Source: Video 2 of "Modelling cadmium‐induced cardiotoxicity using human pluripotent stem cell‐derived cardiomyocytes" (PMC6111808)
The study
The authors differentiate H9 human embryonic stem cells into cardiomyocytes (H9-CMs) in a flat monolayer, purify them by glucose starvation, and use them to test what cadmium chloride does to human heart muscle cells.

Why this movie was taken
It is part of the basic description of the cells before any cadmium experiment. The monolayer was digested into single cells and replated. If the identification is right, the cells are untreated. The image is transmitted light with no fluorescent marker, so grey levels show only cell shape and outline. There is one panel, with black bars at the left and right that are not data. No clock or scale bar is printed, and the frame interval and scale are not stated. Many frames are repeats of the one before.

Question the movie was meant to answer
What do the H9-CMs look like after dissociation, and do any of them move, where and how regularly?

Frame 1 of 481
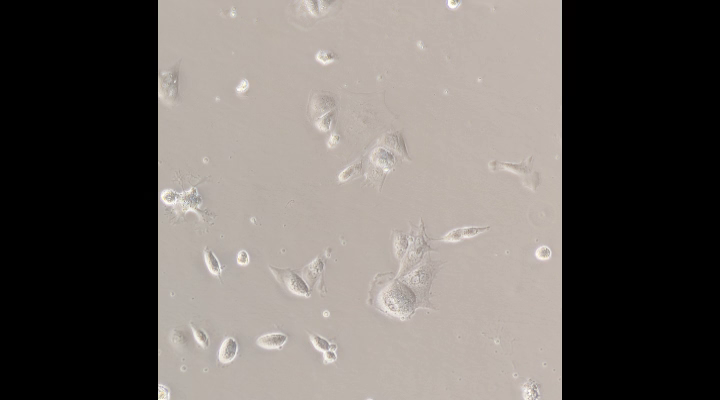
These are probably human cardiomyocytes made from H9 embryonic stem cells, digested out of a monolayer and replated, but they may not be untreated. The study's other clips run from a beating monolayer, through beating digested cells and a beating undosed control, to rounded fragments after what is probably the top cadmium dose. This sparse field best fits the gap before that last clip, the 30 µM cadmium chloride dose for 24 h, although no label confirms it. The cells are in mixed states: some are round and refractile, either poorly attached or dying, others are compact ovals or spindles, and a few are flattened into broad, thin lamellae with pointed adhesions. One ragged, granular cell with frayed processes looks damaged, and debris suggests some cells have died. Digestion or cadmium could each explain this; one frame cannot say whether cells are spreading or pulling back.

In cardiomyocytes generally, depolarisation opens calcium channels, the sarcoplasmic reticulum releases more calcium, and myosin pulls on actin until calcium is pumped away again. Cadmium blocks calcium channels and promotes apoptosis in other heart models (reviewed in PMC11335801), so loss of beating would be one expected effect. Shape alone cannot identify a myocyte here, since no sarcomeres are resolved, and a single frame cannot show beating.

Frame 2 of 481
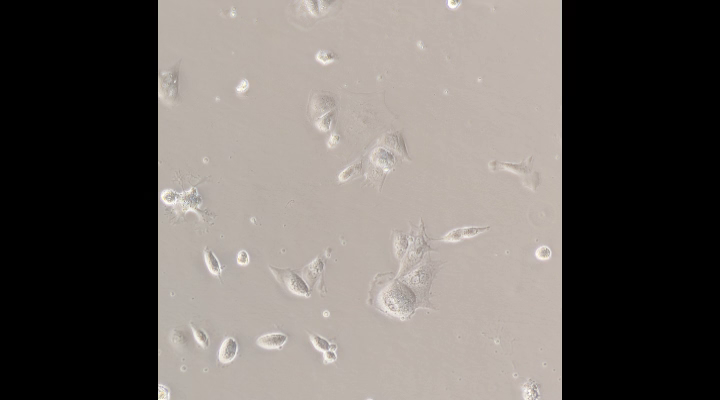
No cell shortened, spread or shifted its contacts over this single step. The large domed cell, the flattened neighbours pressed against it, the nearby pair and the isolated ovals and spindles all keep the same outlines, and their granules stay in place.

This says little about whether the cells can beat. In cardiomyocytes generally, a contraction is brief and followed by a longer relaxed phase in which calcium has been pumped back into the sarcoplasmic reticulum, so a cell caught between beats looks just like one that never beats. This frame may also simply repeat the one before it, in which case no biological time has passed. The unchanged outlines do give a baseline: a myocyte that later pulls in and returns to this shape would be beating, whereas slow, one-way movement of an edge would point to spreading or crawling.

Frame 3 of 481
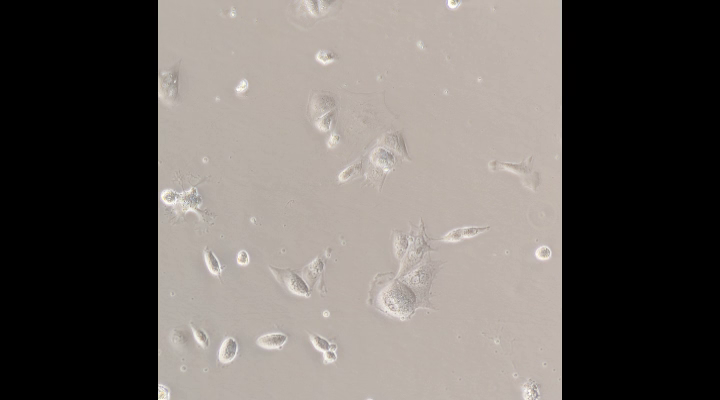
The cells remain mechanically quiet: no myocyte has visibly shortened, and none has moved its edge. The compact ovals and spindles keep their length and their fine tail-like attachments, the touching pair keeps its shared border, and the damaged, granular cell neither rounds up further nor loses its frayed processes. A faint overall change in texture is at the level of video compression, so it should not be read as granules moving inside the cells.

The stillness fits relaxed myocytes between beats, with calcium low and few myosin heads pulling, but it fits non-beating cells equally well. Because the frame interval is unknown, the pause cannot be turned into a beat rate. The steady outlines do suggest that spreading and crawling, which in most adherent cells take minutes to hours, are too slow to register over such a short step.

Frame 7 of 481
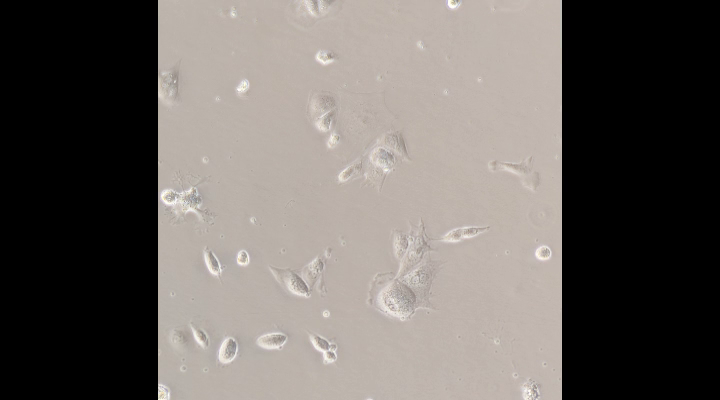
The cells stay at rest over this slightly longer stretch: none shortens and recovers, and none advances or withdraws an edge. The spindle cell tethered to the large cluster by a thin process is a useful strain gauge, because a contraction on either side should tug that tether or its anchor point, and neither moves. The close pair likewise keeps its pointed tails and shared border, so there is no sign of one cell pulling on the other.

If these are beating myocytes, they are probably still between beats, with calcium low and actin-myosin force near its resting level. Cells that are quiescent, damaged or not myocytes would look the same, and so would very small contractions hidden by firm attachment to the dish. With the time step unknown and some frames repeated, this pause still cannot tell these possibilities apart.

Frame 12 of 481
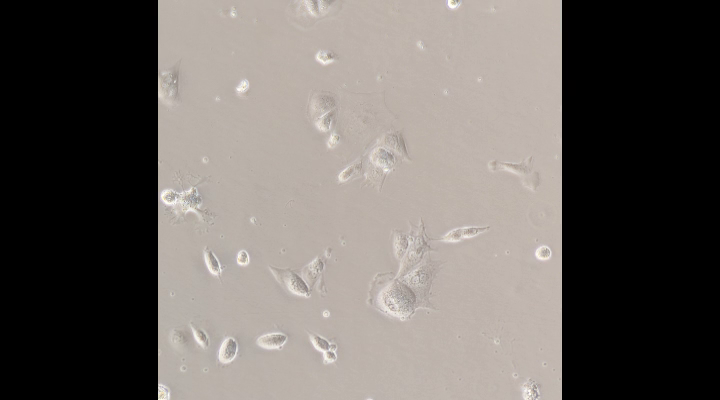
The cells remain mechanically quiet: none visibly shortens and recovers, and none extends or withdraws an edge. The tethered spindle cell keeps its length and the angle of its thin process, and the spiky adhesions of the cluster beside it stay in place, so no pulse of force large enough to see has passed between them.

The flattened cell next to the large domed one contains two rounded profiles, possibly two nuclei or one nucleus with prominent internal structure. Some stem-cell-derived cardiomyocytes are binucleate, but so are some non-muscle cells, so this does not settle its identity.

The quiet run is longer now, but repeated frames may add little real time to it. Relaxed myocytes between beats and cells that do not beat at all both still fit.

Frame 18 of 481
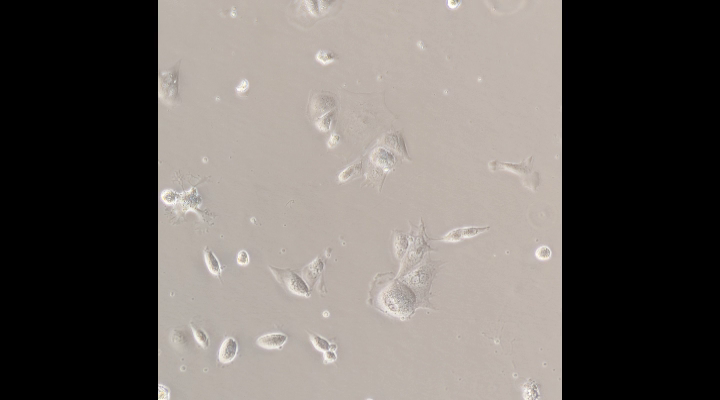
The attached cells remain mechanically quiet: no ovals or spindles shorten and recover, the touching pair keeps its shared border, and the tether between the spindle cell and the cluster holds its length and angle. Any small differences in texture are no larger than the flicker between neighbouring frames, so they do not count as twitches.

One change outside the cells helps with timing. The rim of a faint, out-of-focus ring at the upper edge of the field, only a sideways smear at the start of this interval, is now sharper and lies further to one side. It is probably a loose cell or debris suspended above the dish, and the smearing suggests that it was moving quickly as the medium sloshed. Real time has therefore passed, and the stillness is not entirely due to repeated frames.

The attached cells holding position while something swings past fits cells anchored to the dish with low actin-myosin force. They could be myocytes resting between beats or cells that do not beat, and the interval is still unknown.

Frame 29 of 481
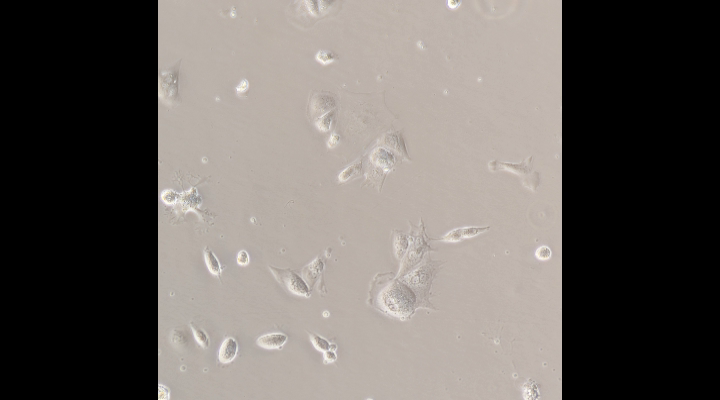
The attached cells still show no visible contraction, but time has clearly passed. The faint ring near the upper edge has swung sideways by about a quarter of its diameter and moved slightly further into the field, so it is probably a loose cell or debris carried above the dish by the medium.

Against that movement, the ovals and spindles keep their length and tail attachments, the touching pair keeps its shared border, and the tether between the spindle cell and the cluster neither tightens nor slackens. No pulse of actin-myosin force is large enough to see. Because fluid slows close to the dish, holding still does not by itself show how strong the adhesions are.

The stillness can no longer be put down to repeated frames. Slow-pacing myocytes between beats remain possible, as do quiescent cells or non-myocytes.

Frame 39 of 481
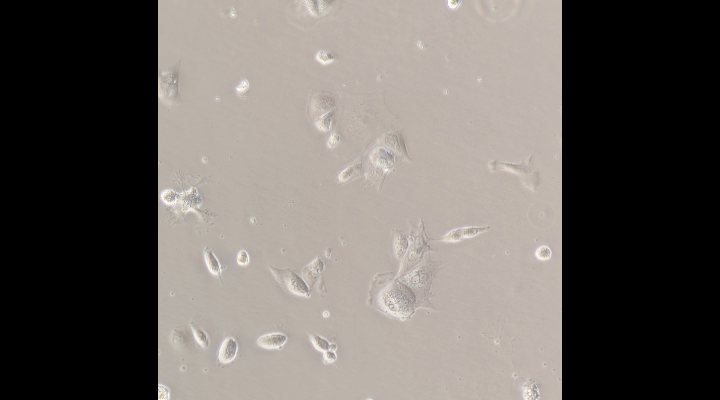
The attached cells remain mechanically quiet while the faint, out-of-focus ring near the upper edge creeps further into the field. Its sideways swing has stopped, as if sloshing in the medium is dying away and leaving a slower, steady drift. Real time is therefore still passing, and the stillness of the cells is not just a frozen image.

The very thin, spread cell in the upper group offers another test of force. It lies between two sets of thicker neighbours, so a contraction on either side should pull on its broad lamella or shift the cells at its margins, yet those cells hold their positions. Its far edge looks slightly fainter, but that is within compression flicker and is not evidence of retraction. The isolated ovals and spindles also keep their length.

Any myocytes among these cells are probably relaxed, with little cross-bridge force. Slow or irregular pacing, quiescence or injury, and non-muscle identity all remain possible.

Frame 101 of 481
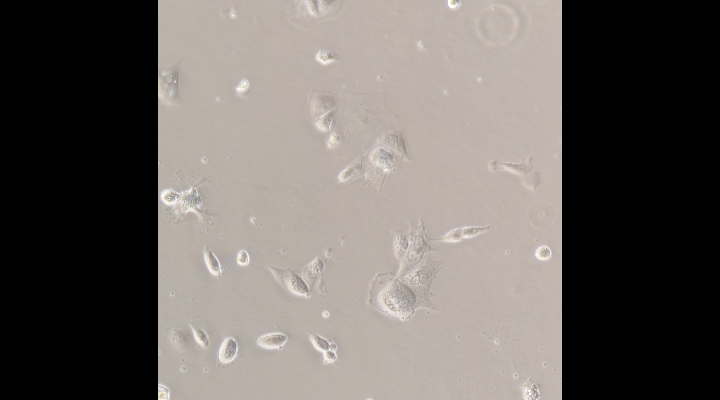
The attached cells stay mechanically quiet through every distinct image of this longer interval. The ovals and spindles keep their length and tail attachments, the touching pair keeps its border, and the spindle cell's tether to the cluster neither tightens nor slackens. Meanwhile the suspended, out-of-focus ring drifts steadily inward until its whole outline is in view, so real time is passing.

One cell does show internal movement: granules inside the large domed cell jiggle independently while its outline stays fixed. Scattered, uncoordinated movement fits organelles shifting in fluid cytoplasm; a beat would pull them together and return them together.

This stretch lasts almost one whole beat cycle at the pace of the study's beating clips, about 70 to 80 frames, where each contraction spans several distinct images. A similar beat would therefore probably have shown here. Any myocytes are probably quiescent, much slower, or too weak to move their contents visibly. Injury from cadmium or from digestion could each contribute, but both are guesses.

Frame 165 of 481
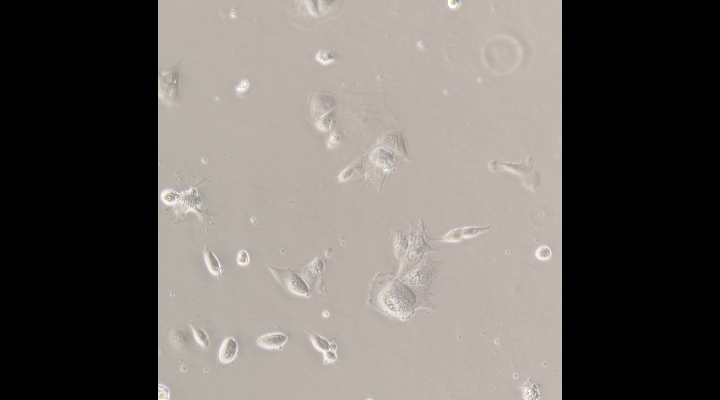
The attached cells hold their resting shapes again, with no sustained shortening, spreading or retraction and no twitch in any distinct image. The isolated cell with a narrow waist and broad, lobed end is a useful test of a lone cell: contraction should shorten its waist or pull in its thin end, but both stay in place. The ovals and the touching pair likewise show no change beyond flicker.

The suspended ring has meanwhile drifted steadily by most of its own diameter, so the medium is moving slowly above cells that stay put.

Together with the interval before, the quiet run now exceeds one full beat cycle of the study's beating clips. Even a myocyte pacing at that slow rate should have shortened and relaxed at least once. Firm attachment could hide the outline's movement, as in other single stem-cell-derived cardiomyocytes whose interior moves while the edge does not (PMC3984432), but the contents of these cells show no shared pulse either. Slower pacing or very weak beats remain possible.

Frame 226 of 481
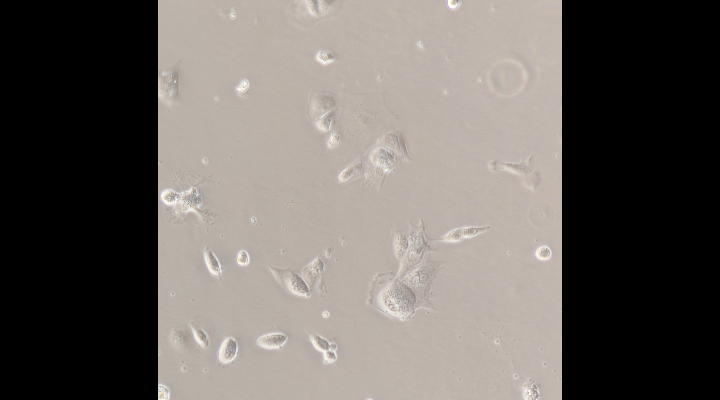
The attached cells remain mechanically quiet, with no shortening and recovery in any distinct image. The waisted isolated cell keeps both its thin end and its broad lobe in place, and the cells in the upper group hold their margins and pointed adhesions. Granules inside the large domed cell keep jiggling, but without a common pull.

The drifting ring has moved about two-thirds of its diameter further into the field and its rim is slightly crisper, although its size has barely changed. A second faint ring, below the waisted cell, has not moved, so the drift is not a shift of the whole image.

A loose object crossing the field this smoothly suggests that the stretch is short. Crawling or spreading could therefore be under way too slowly to show. Beating at the pace seen in the study's beating clips should have shown by now, so any myocytes here are probably quiescent, much slower or too weak to see.

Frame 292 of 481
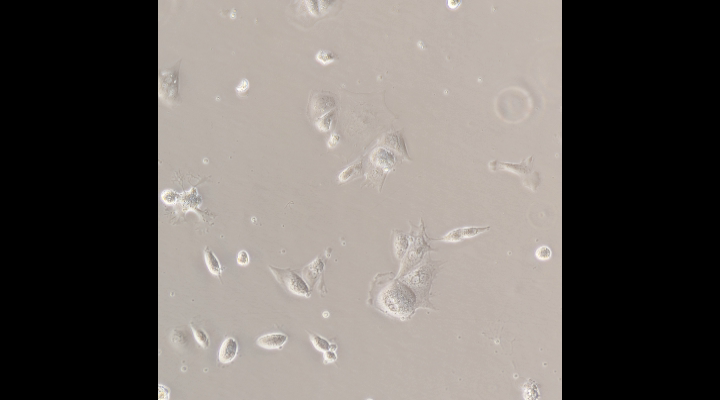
The attached cells again hold their resting shapes, and no cell shortens and recovers in any distinct image. The waisted cell, which should narrow or draw in its lobe if it contracted, keeps both ends planted, and the large domed cell does not pull on the margins of its flattened neighbours. Any myocytes among them are therefore probably relaxed or quiescent, or contracting too weakly to deform their adhesions visibly.

The suspended ring drifts smoothly by about three-quarters of its diameter toward the waisted cell. It shrinks only slightly, which agrees weakly with slow sinking but could equally be a small optical change, so it cannot serve as a clock for the cells.

The quiet run now covers several beat cycles at the pace of the study's beating clips. That argues against regular beating at such a rate in any of these cells, not just against vigorous beating in many. Much slower pacing or very weak beats are still not excluded.

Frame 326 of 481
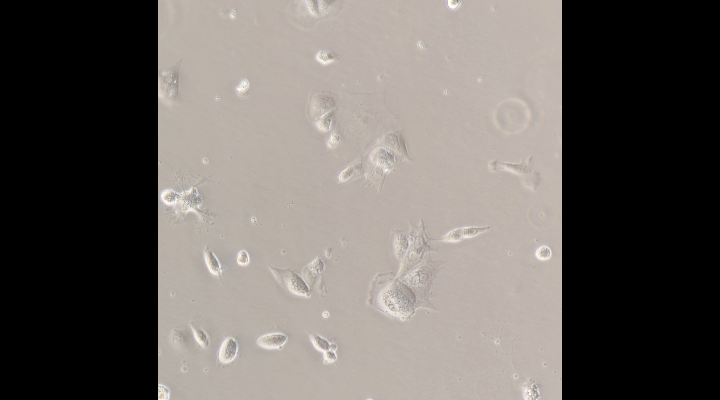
The attached cells remain at mechanical rest: none shortens and recovers in any distinct image, and none moves an edge. The waisted cell keeps its thin end and broad lobe planted, the spindle cell's tether holds its length, and the touching pair and isolated ovals keep their outlines. Any myocytes among them are probably relaxed, with calcium low and few cross-bridges pulling, although non-beating cells or non-myocytes would look the same.

The suspended ring drifts about another third of its diameter toward the waisted cell without changing size noticeably. The interval is too short to show whether it is sinking slowly, so the elapsed time stays unknown. This stretch alone is shorter than one beat cycle in the study's beating clips, but it extends a run of several such cycles without a beat, so regular pacing at that rate now looks unlikely in any of these cells.

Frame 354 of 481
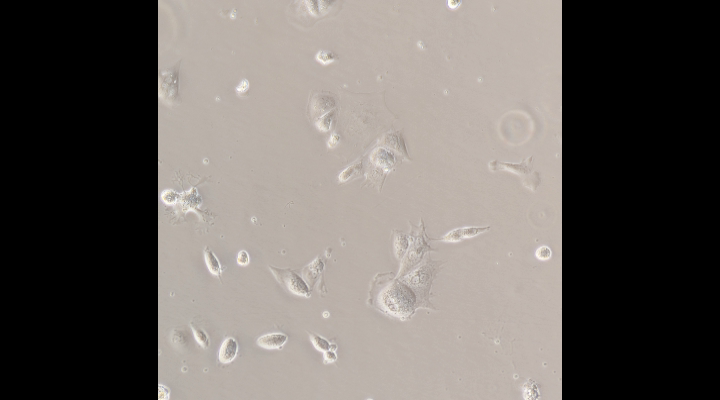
The attached cells remain mechanically quiet, and none shortens and relaxes. The waisted cell would reveal contraction by drawing its thin end toward its lobe, but both ends stay planted even as the suspended ring drifts about a third of its own diameter closer. The spindle's tether, the touching pair and the ovals also keep their shapes, so any myocytes among them are probably relaxed, with low calcium and little myosin force.

The time scale matters here. If the movie plays at ordinary video speed, which is a guess, this stretch lasts about a second. Stem-cell-derived cardiomyocytes in other work often beat around once a second or slower, with each contraction and relaxation taking a few tenths of a second. A strong beat in this stretch would then probably have shown, but a slow pacemaking cell could simply be between beats. Spreading or crawling would be far too slow to appear.

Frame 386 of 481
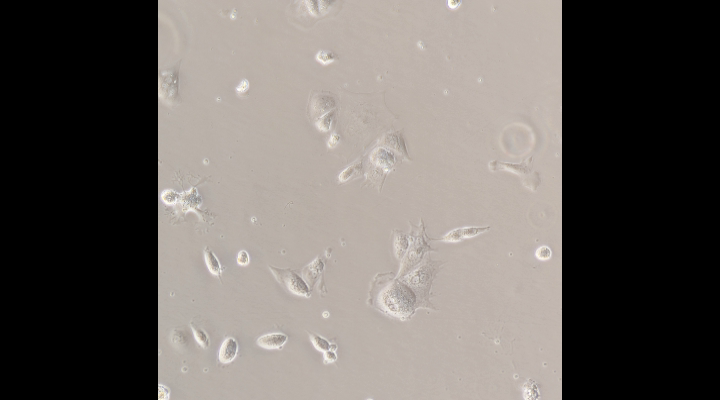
The attached cells remain mechanically quiet, and none shortens and recovers in any distinct image. The suspended ring drifts about another third of its diameter, until its rim reaches the upper projection of the waisted cell. That projection neither bends nor retracts, and the ring keeps its round outline, so the two are probably at different heights rather than touching. The spindle's tether, the touching pair and the ovals also hold their shapes, which fits quiescent myocytes with little cross-bridge force, or cells that do not beat.

The drift mainly shows that time is passing. Flow this gentle weakens further close to the dish, so even loosely gripped cells might stay put. Another stretch without a beat adds to the case against regular pacing, while very slow or very small twitches remain possible.

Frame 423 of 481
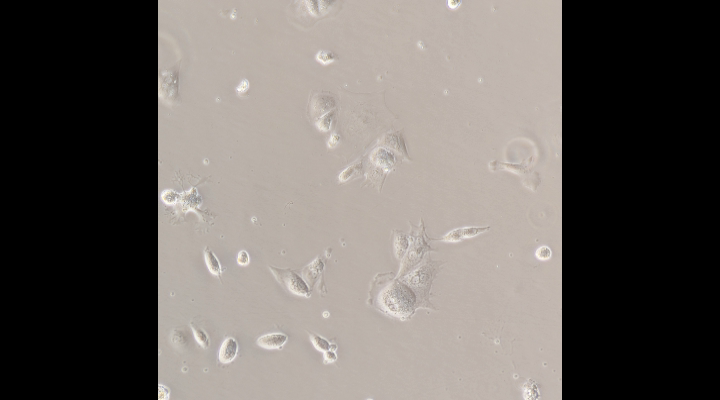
The attached cells remain mechanically quiet, and none shortens and recovers at the sampled moments. The suspended ring drifts steadily by about half its diameter and now overlaps the waisted cell's upper projection and waist. The cell's outline stays visible through the ring and neither bends nor is pushed aside, and the ring does not slow or deform. This strengthens the reading that the loose cell or debris is passing above the attached cell rather than touching it, so the cell's stillness says nothing about its response to touch.

A second, larger faint arc beside the cell at the opposite edge of the field has moved in roughly the same direction, which supports a shared slow flow in the medium rather than self-propelled movement.

The spindle's tether, the touching pair and the ovals keep their shapes. Myocytes among them are probably relaxed or quiescent, with few cross-bridges pulling. Frequent, strong beating looks still less likely, but a rare or very weak twitch remains possible.

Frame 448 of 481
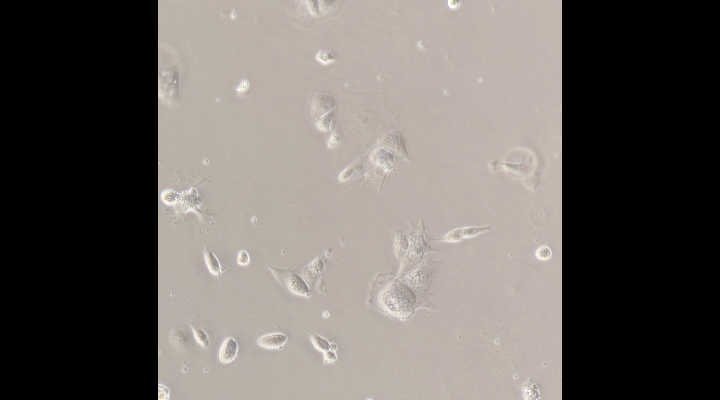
The attached cells remain mechanically quiet, and none shortens and recovers at the sampled moments. The waisted cell keeps its thin end, upper projection and lobe in place while the suspended ring drifts about another third of its diameter, until it encloses most of the waist. The cell's outline stays sharp inside the ring, which again fits a loose cell or debris passing overhead. The faint arc beside the cell at the opposite edge moves a similar distance in the same direction, strengthening the case for slow flow in the medium. That edge cell's altered shading follows the passing arc, so it is not evidence of contraction.

The spindle's tether, the touching pair and the ovals also hold their shapes. Any myocytes here are probably relaxed or quiescent. They could also be developing tension without visible shortening, because firm adhesion to a stiff dish can hold a weak, immature cell at nearly constant length. Outlines alone cannot separate these possibilities; a calcium or voltage signal could.

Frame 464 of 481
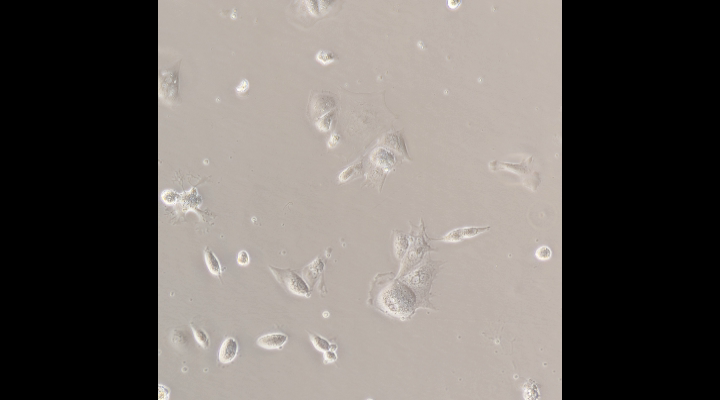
The attached cells remain mechanically quiet, and none shortens and recovers. The waisted cell looks slimmer and its upper projection softer, but both ends keep their positions, so the change comes from the overlying object's halo rather than from myosin-driven shortening.

That halo changes because the medium has begun to slosh. The suspended ring, sharp until just before, is now smeared sideways and displaced slightly back, and the arc beside the cell at the opposite edge smears at the same time. Two separate objects blurring together fits a shared jolt, perhaps a touch to the dish or microscope, and not a loose cell bursting, attaching or sinking.

The spindle's tether, the touching pair and the ovals do not move with the fluid, and neither do the round, refractile cells, so even these are resting on or held by the dish. Relaxed or quiescent myocytes still fit, as do non-myocytes.

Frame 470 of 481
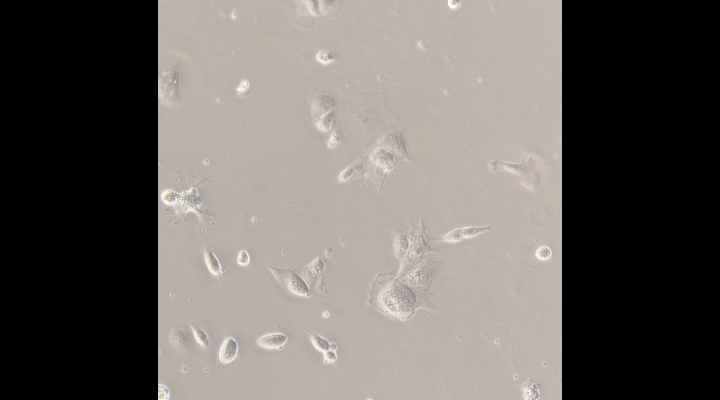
The attached cells remain mechanically quiet, and none shortens and recovers over this short step. The waisted cell keeps its thin end, upper projection and lobe tip in place. The shading around its projection and lobe changes only because the overhead object has swung toward and over the lobe.

The faint arc beside the cell at the opposite edge swings the same way at the same moment, onto clear ground beyond that cell. Objects at the two sides of the field moving together show the medium itself sloshing, with the ring still smeared by its speed. This is fluid motion, not movement of the cells' own making.

The spindle's tether, the touching pair, the ovals and the round cells stay where they were while the fluid above them moves. They are therefore attached, or at least settled on the dish, but no cell answers the jolt with a visible twitch. Quiescent myocytes and non-beating cells all still fit.

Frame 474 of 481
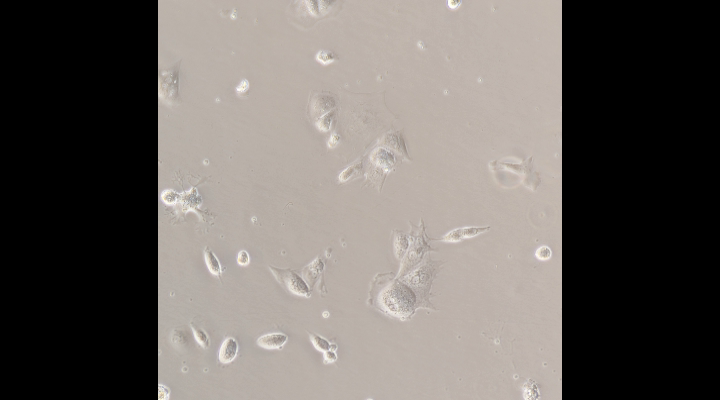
The attached cells remain mechanically quiet. The waisted cell keeps its thin end, upper projection and lobe tip in the same places, although its waist and thin end look different where the overhead ring now crosses them. A contracting myocyte would bring those ends closer together, so this is the halo of the passing object rather than myosin-driven shortening.

The ring is sharp again but has swung back by more than half its diameter, from over the lobe to the thin end, which is against the direction of its last move. The arc at the opposite edge swings back with it and almost leaves the field. A reversal shared by both objects confirms that the medium is sloshing to and fro, and the ring's intact outline shows that the loose cell or debris has neither burst nor settled.

The spindle's tether, the touching pair and the ovals hold their shapes and positions through the reversal. Quiescent myocytes and non-myocytes remain equally possible.

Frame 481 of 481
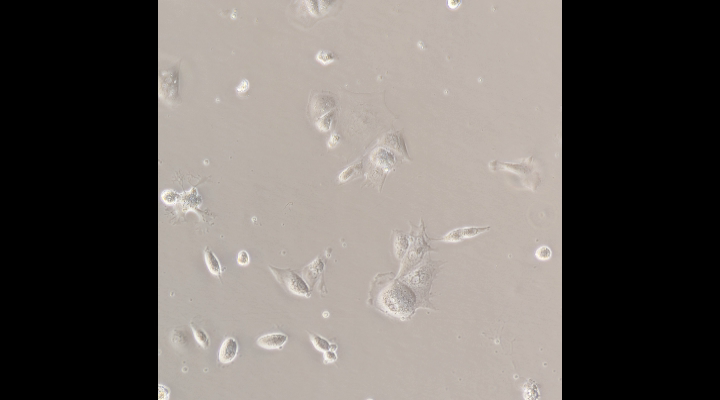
The attached cells end the movie as they began it, mechanically quiet. The waisted cell keeps its thin end, upper projection and lobe tip in place. Its waist looks plainer only because the overhead ring has swung back toward the lobe and is smeared by its own speed, and the arc at the opposite edge returns into view with it. The medium is still sloshing, and the change is not evidence of myosin-driven shortening.

The spindle's tether, the touching pair and the ovals also hold their shapes. Overall, single cells and small groups persist on the dish, but no cell beats in any distinct image, over a run equal to six or seven beat cycles of the study's beating clips. Nor does any pull pass between neighbours. Any myocytes are therefore probably quiescent, much slower, or too weak to move visibly. If these are the cells exposed to 30 µM cadmium, lost beating would fit blocked calcium entry or general injury, but nothing in the image reports calcium or cell death. Stillness in this dish does not show that untreated dissociated H9-CMs cannot pace themselves.

